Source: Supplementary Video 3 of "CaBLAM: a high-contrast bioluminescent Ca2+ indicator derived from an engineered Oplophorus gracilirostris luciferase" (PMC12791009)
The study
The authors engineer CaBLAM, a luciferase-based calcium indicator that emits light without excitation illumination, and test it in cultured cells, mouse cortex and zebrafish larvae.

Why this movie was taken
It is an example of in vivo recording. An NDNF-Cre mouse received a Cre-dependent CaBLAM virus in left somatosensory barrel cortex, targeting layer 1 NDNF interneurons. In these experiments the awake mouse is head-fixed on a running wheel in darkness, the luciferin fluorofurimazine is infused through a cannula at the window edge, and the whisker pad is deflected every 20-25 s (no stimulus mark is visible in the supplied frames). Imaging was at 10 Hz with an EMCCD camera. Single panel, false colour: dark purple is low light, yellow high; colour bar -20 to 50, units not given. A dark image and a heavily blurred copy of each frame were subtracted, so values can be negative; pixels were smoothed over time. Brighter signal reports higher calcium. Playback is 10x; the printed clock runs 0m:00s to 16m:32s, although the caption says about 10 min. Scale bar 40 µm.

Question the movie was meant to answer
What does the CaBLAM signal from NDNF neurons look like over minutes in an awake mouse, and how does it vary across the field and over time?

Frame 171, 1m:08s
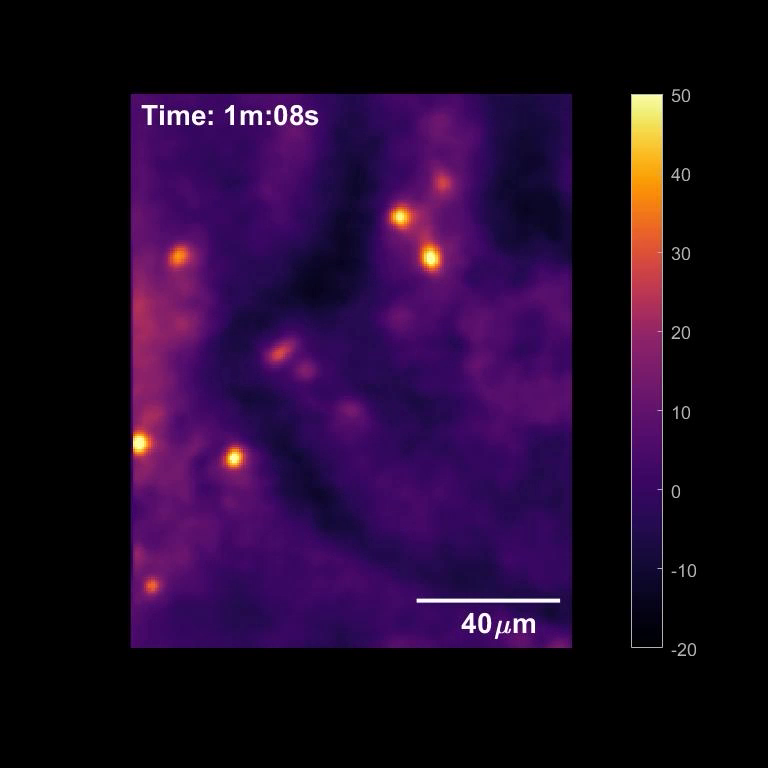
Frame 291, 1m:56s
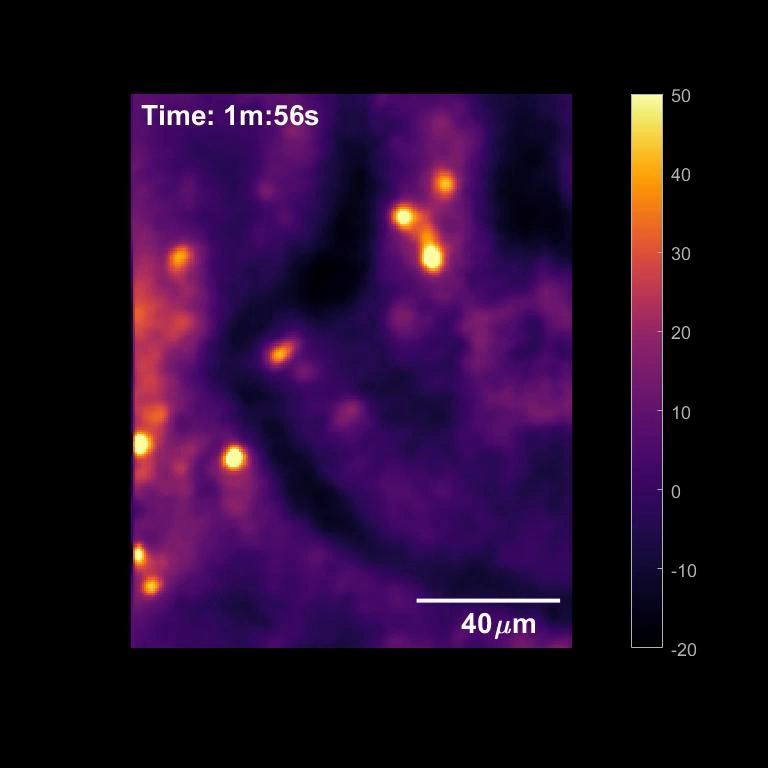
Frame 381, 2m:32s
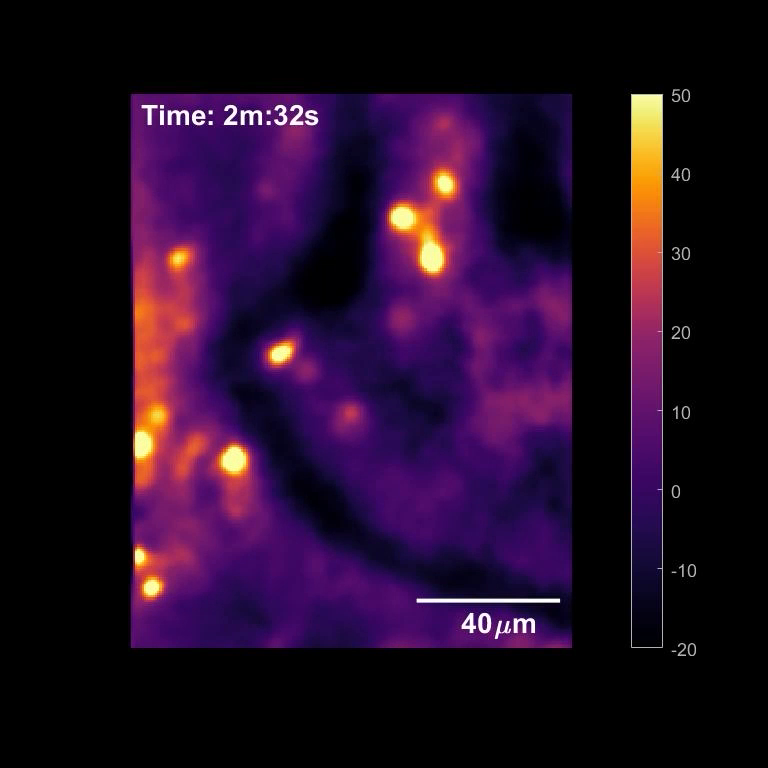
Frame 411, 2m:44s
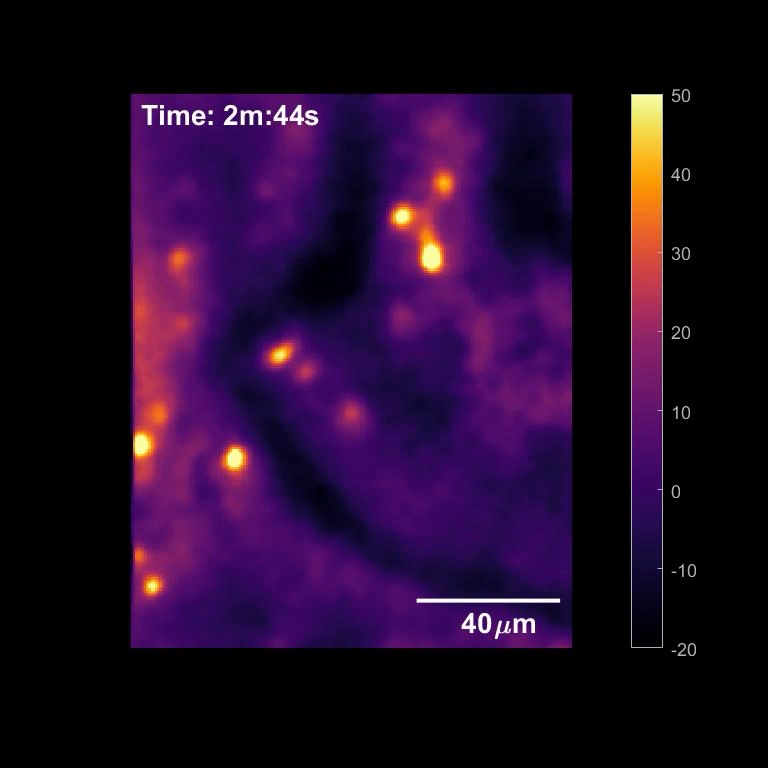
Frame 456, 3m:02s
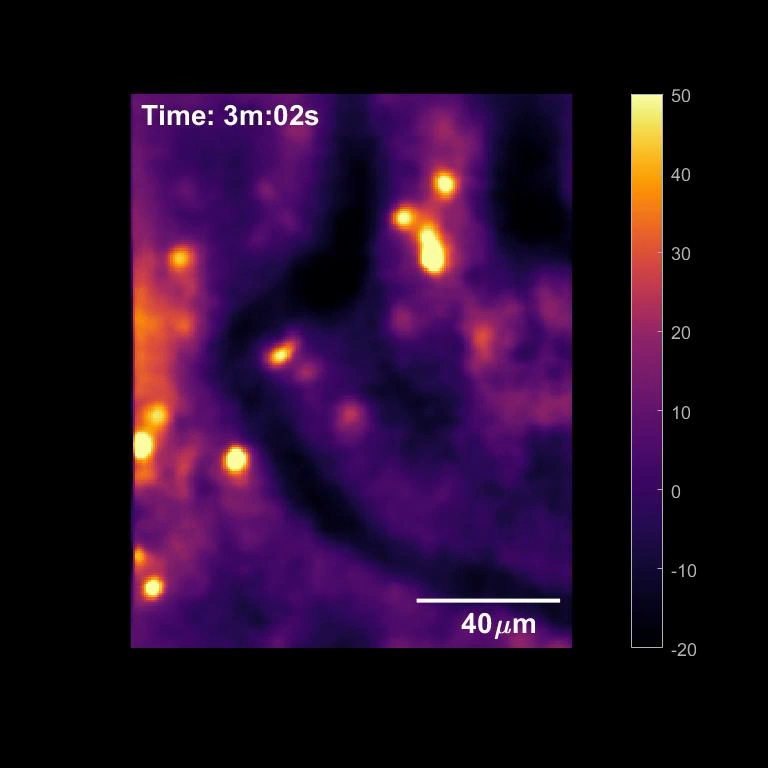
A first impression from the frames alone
Early shared bouts fall near a 14-16 s spacing, so a slow rhythm may be hidden in apparently irregular activity. The notes place shared peaks or rises at 1m:34s, 1m:50s, 2m:18-2m:20s, 2m:32s, 2m:48s, 3m:02s, 3m:32s and 3m:46s. Most gaps are 14-16 s and two are about 30 s, as if single beats were missed; 10m:50s to 11m:04s is also 14 s. A smaller event at 1m:56s and later gaps of 6-24 s do not fit, so this could be chance selection. The printed clock runs to 16m:32s but the caption says about 10 min. If the clock is stretched by about 1.65, the spacing becomes about 9 s, near the roughly 0.1 Hz known for vasomotion, and whisker deflections would fall 33-41 s apart on this clock. The rhythm could be vascular modulation of emitted light, a slow arousal oscillation, or nothing. The summary's search for a 20-25 s stimulus rhythm may also have used the wrong period.

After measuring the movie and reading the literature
No proven slow beat; clock contradicts captions
Brightness bouts shared by many cells and the surrounding tissue are real in this one mouse-cortex movie, but their apparent 14-16 second beat is not shown to be more regular than chance, and the printed clock disagrees with the paper's stated duration by about 1.65 times.

Tests that would settle this, from raw timestamped frames, wheel, pupil and stimulus records and a calcium-insensitive control, could not be run. What follows concerns one movie from one mouse, at one frame per 2 s of printed clock.

The shared bouts are there. Two halves of 16 unsaturated foci follow each other at r=0.70, and 7 of the reader's 8 times fall within 2 s of a peak in the shared signal (frames viewed). In 5 of 5 bouts examined, the decoded image scaled by 1.07-1.48. Cells and surrounding neuropil brightening together would do this, but the cause was not tested.

The beat is not established. Five of 12 shared peaks in the window are missing from the list, including one at 116 s that is taller than most of those listed, and only 4 of 11 gaps are 14-16 s. None of 12 spectral tests is significant, although a 15 s oscillation of 0.3 SD would be found in 93% of full records. The early phase does not carry on after 240 s. Three measurements lean the other way: at a strict threshold 5 of 8 left-edge gaps are 14-16 s, 14 s is the commonest gap in the shared signal, and a test tolerating jitter gives nominal p 0.003-0.047 in all three signals early on. Yet 15-38% of surrogate recordings contain as regular a stretch in this band, and 75-98% when other periods count too. A weak or brief rhythm therefore remains possible. Vasomotion has no spectral support, but vessel diameter was measured only crudely. Whisker responses were not found at either candidate period, with too little power to exclude them.

The reader's clock worry is partly borne out. Extended Data Fig. 2a is labelled 8 min but spans about 13 min by its own bar, a factor of about 1.65, the same as 16m:32s against about 10 min. Seven of 7 prominent events in that figure align with movie bouts at scale 1.02, better than 300 of 300 shuffled lists; they were picked by eye, and only 7 of 15 in the longer list land on strong peaks (p 0.36). A common recording and time base is likely, but whether the clock or the captions err is unknown.

The nearest known result is the source paper itself, whose Fig. 4d,j shows irregular running-linked bouts. No new biology remains; the residue is a caution about durations read from this clock.

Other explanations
BRIEF REAL RHYTHM at 94-230 s only (about 9%): for: nominal p 0.003-0.047 in 3 of 3 signals, strict left-edge gaps. Against: window and period chosen after looking; 15-38% of surrogate records match in this band; early spectrum flat there, though power is low below 0.5 SD.
VASOMOTION (about 4%): for: 14-16 s becomes about 9 s on a 1.65-stretched clock, near 0.1 Hz; a crude vessel width correlates with the shared signal (r 0.32, zero lag). Against: no spectral peak; width power is largest at 25-62 s; brightness thresholding alone could give that correlation. Arteriole diameter was not properly measured.
SLOW AROUSAL OSCILLATION (about 5%): untestable without wheel or pupil data; no rhythm seen.
WHISKER STIMULI: whole-record jittered trains p 0.62-0.80 (20-25 s) and 0.76-0.94 (33-41 s); power for 1-SD responses only 0.47 and 0.17, so neither clock is supported or excluded. Two isolated local band hits point opposite ways (left 33-41 s p 0.031; right 20-25 s p 0.027) and are uncorrected.
ALIASING: content above 0.25 Hz folds back at one frame per 2 s; not testable here.
SATURATION: 8 of 32 foci are clipped in 18-51% of their pixels, but 16 unsaturated foci and the left edge (0.03% clipped) also show no whole-record beat.

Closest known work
Nearest, opened: PMC12791009 (source paper). Same: irregular bouts across NDNF cells, linked to running. Different: no rhythm claimed. Nothing biological is left as new; only the time-base conflict is additional.
PMC11023696 (opened, passages): spontaneous vasomotion near 0.1 Hz in awake mice, measured from vessels; same candidate frequency, not found here.
PMC12119086 (opened, passages): apparent signals of about 1% at locomotion onset in calcium-independent GFP; same kind of confound, smaller than the 1.07-1.48 scaling here, different optics.
PMC6226614 (opened, passages): NDNF layer 1 calcium in awake mice during auditory learning; no comparable rhythm in the passages read.
PMC7758068, PMC12604857 (abstracts only): awake hemodynamics and vasomotion.

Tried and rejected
Multitaper spectra and autocorrelation on 4 signals and 3 windows against AR(1) rank-matched surrogates; peak intervals at three prominences, rigid comb (early p 0.20 with best period 22.5 s; whole record p 0.44, best 15.0 s) and forward projection; jittered-beat dynamic programming with injected positive controls and look-elsewhere correction; vessel width; whisker period on both clocks (underpowered); Fig. 4d match (not significant). A check returned nothing and was rerun as a check. In the cultured-neuron movie the autocorrelation recovers the visible stimulus repeat (0.82 at lag 27 kept frames), so the method finds a clear case.
Corrected since the first version: the omitted peaks at 102 and 198 s are low, not of similar size; the clock claims are less certain.

